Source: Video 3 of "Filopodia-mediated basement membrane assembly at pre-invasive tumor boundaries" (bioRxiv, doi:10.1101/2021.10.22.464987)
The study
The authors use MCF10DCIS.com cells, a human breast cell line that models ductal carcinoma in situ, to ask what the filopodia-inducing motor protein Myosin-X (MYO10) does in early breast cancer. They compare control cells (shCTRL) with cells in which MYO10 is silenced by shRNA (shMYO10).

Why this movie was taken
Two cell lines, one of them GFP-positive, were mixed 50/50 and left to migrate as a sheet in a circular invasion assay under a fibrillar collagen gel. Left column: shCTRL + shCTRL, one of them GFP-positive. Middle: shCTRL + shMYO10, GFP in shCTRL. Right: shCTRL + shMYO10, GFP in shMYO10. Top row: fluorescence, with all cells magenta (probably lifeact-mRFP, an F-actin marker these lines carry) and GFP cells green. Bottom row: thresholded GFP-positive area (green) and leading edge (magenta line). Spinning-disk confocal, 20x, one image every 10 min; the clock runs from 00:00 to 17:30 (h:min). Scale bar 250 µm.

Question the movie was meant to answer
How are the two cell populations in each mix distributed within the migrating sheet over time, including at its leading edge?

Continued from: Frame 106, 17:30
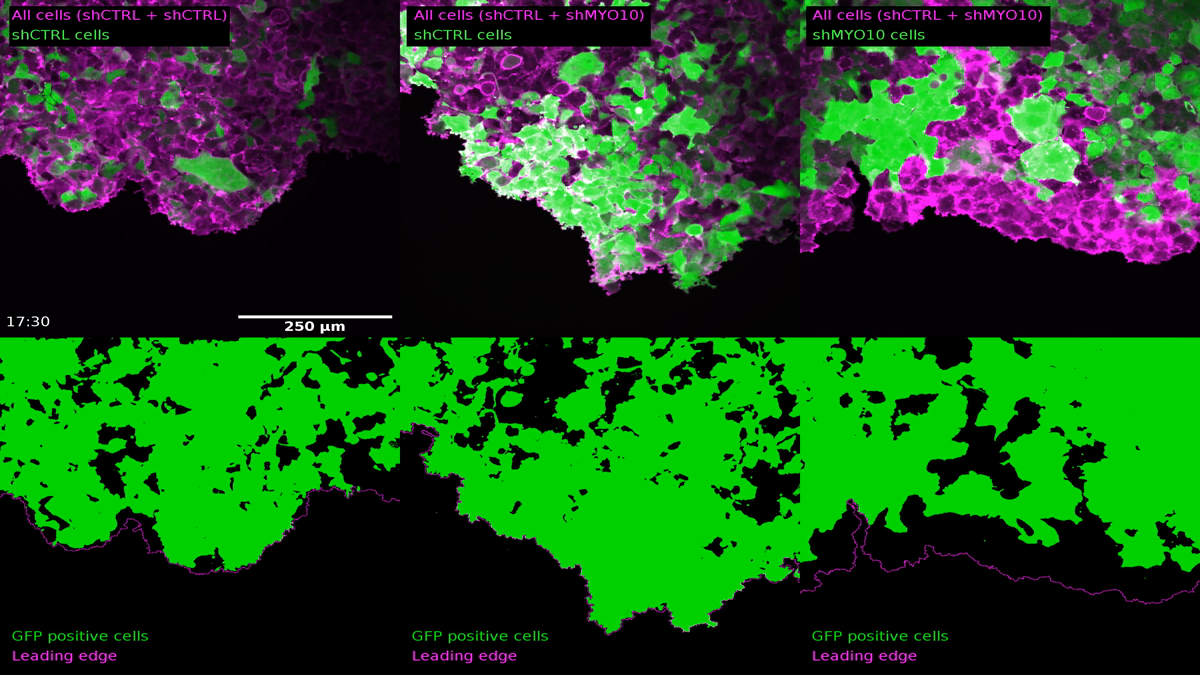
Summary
These DCIS-like breast carcinoma cells migrate under collagen as cohesive sheets. Edge cells probably grip matrix through actin-rich protrusions, while junctions couple them to followers. From 00:00, GFP-positive shCTRL cells held most of one mixed front. In the reciprocal mix, a GFP-negative, presumably shCTRL, rim a few rows deep lay ahead of most shMYO10 cells.

Over 17:30 the furthest tips advanced roughly 210 µm in the mix with GFP-positive shCTRL cells, 120 µm in the reciprocal mix and 100 µm in the control-only sheet. Both mixes contain both genotypes and only one local front was filmed for each, so these speeds do not measure a MYO10 effect.

The rim persisted while parts of it advanced or slipped back. shMYO10 cells still moved and gained a little edge around 09:20, in the notch and on the far flank, then lost much of it by 16:20 as the notch narrowed almost shut. GFP control cells in the control-only sheet led at first but lost the tip to GFP-negative neighbours by about 09:00. A GFP-dim cell held the advancing corner of the GFP-shCTRL front from about 07:30, and two coupled prongs led it by 16:20. A giant shMYO10 cell rounded up and divided, apparently into three, at about 06:40.

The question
Partly answered. Both populations occupy the sheet interior, but control cells are favoured at the leading edge under both labels. Clearly GFP-positive shMYO10 cells fill only about 5-10% of the outermost 20 µm throughout, against roughly a quarter of the tissue 60-120 µm behind at the start and half at the end. In the GFP-shCTRL mix the bright GFP share of the outermost 20 µm rises from about a third to over half while staying near half further back, though brightening GFP may contribute. The label swap argues against GFP itself causing the bias. In the control-only sheet, however, the GFP share at the edge falls from a fifth to under a tenth, so a shift of that size needs no MYO10 difference. Because the bias exists at 00:00, the movie shows persistence better than how sorting arose. Variable GFP brightness and thresholding blur identity, and one field per mix cannot establish frequency.

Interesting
1. The GFP-negative rim cells become somewhat more tightly packed, with roughly a fifth less area per cell from about 09:20 than in the first hours. Collagen resistance, pushing followers or division could crowd them. I am moderately sure of the packing, less of its cause, since overlapping layers could mimic it. Nuclear labelling with z-stacks, collagen softening and blocked division would separate these.

2. The shMYO10 cells near the notch loosen into strands at 11:40, regroup by 14:00 and remain a block at 17:30. They could cohere preferentially, or be squeezed together by advancing neighbours. Confidence is low. Tracking, replicate fields, and junction-tension and cadherin measurements could test this.

3. The giant shMYO10 cell splits into about three lobes at 06:40, they respread as three bordered cells by 08:10, and only two outlines are clear at the end, so two products may have fused again. I am confident of the division, less of the count. In HeLa and MDA-MB-231 cells MYO10 knockdown raises multipolar spindles (PMC12121739), but a polyploid cell could divide this way without it, and the control-only sheet also holds an unusually large GFP shape. Counting multipolar divisions in both lines with DNA and centrosome labels would test a MYO10 role.

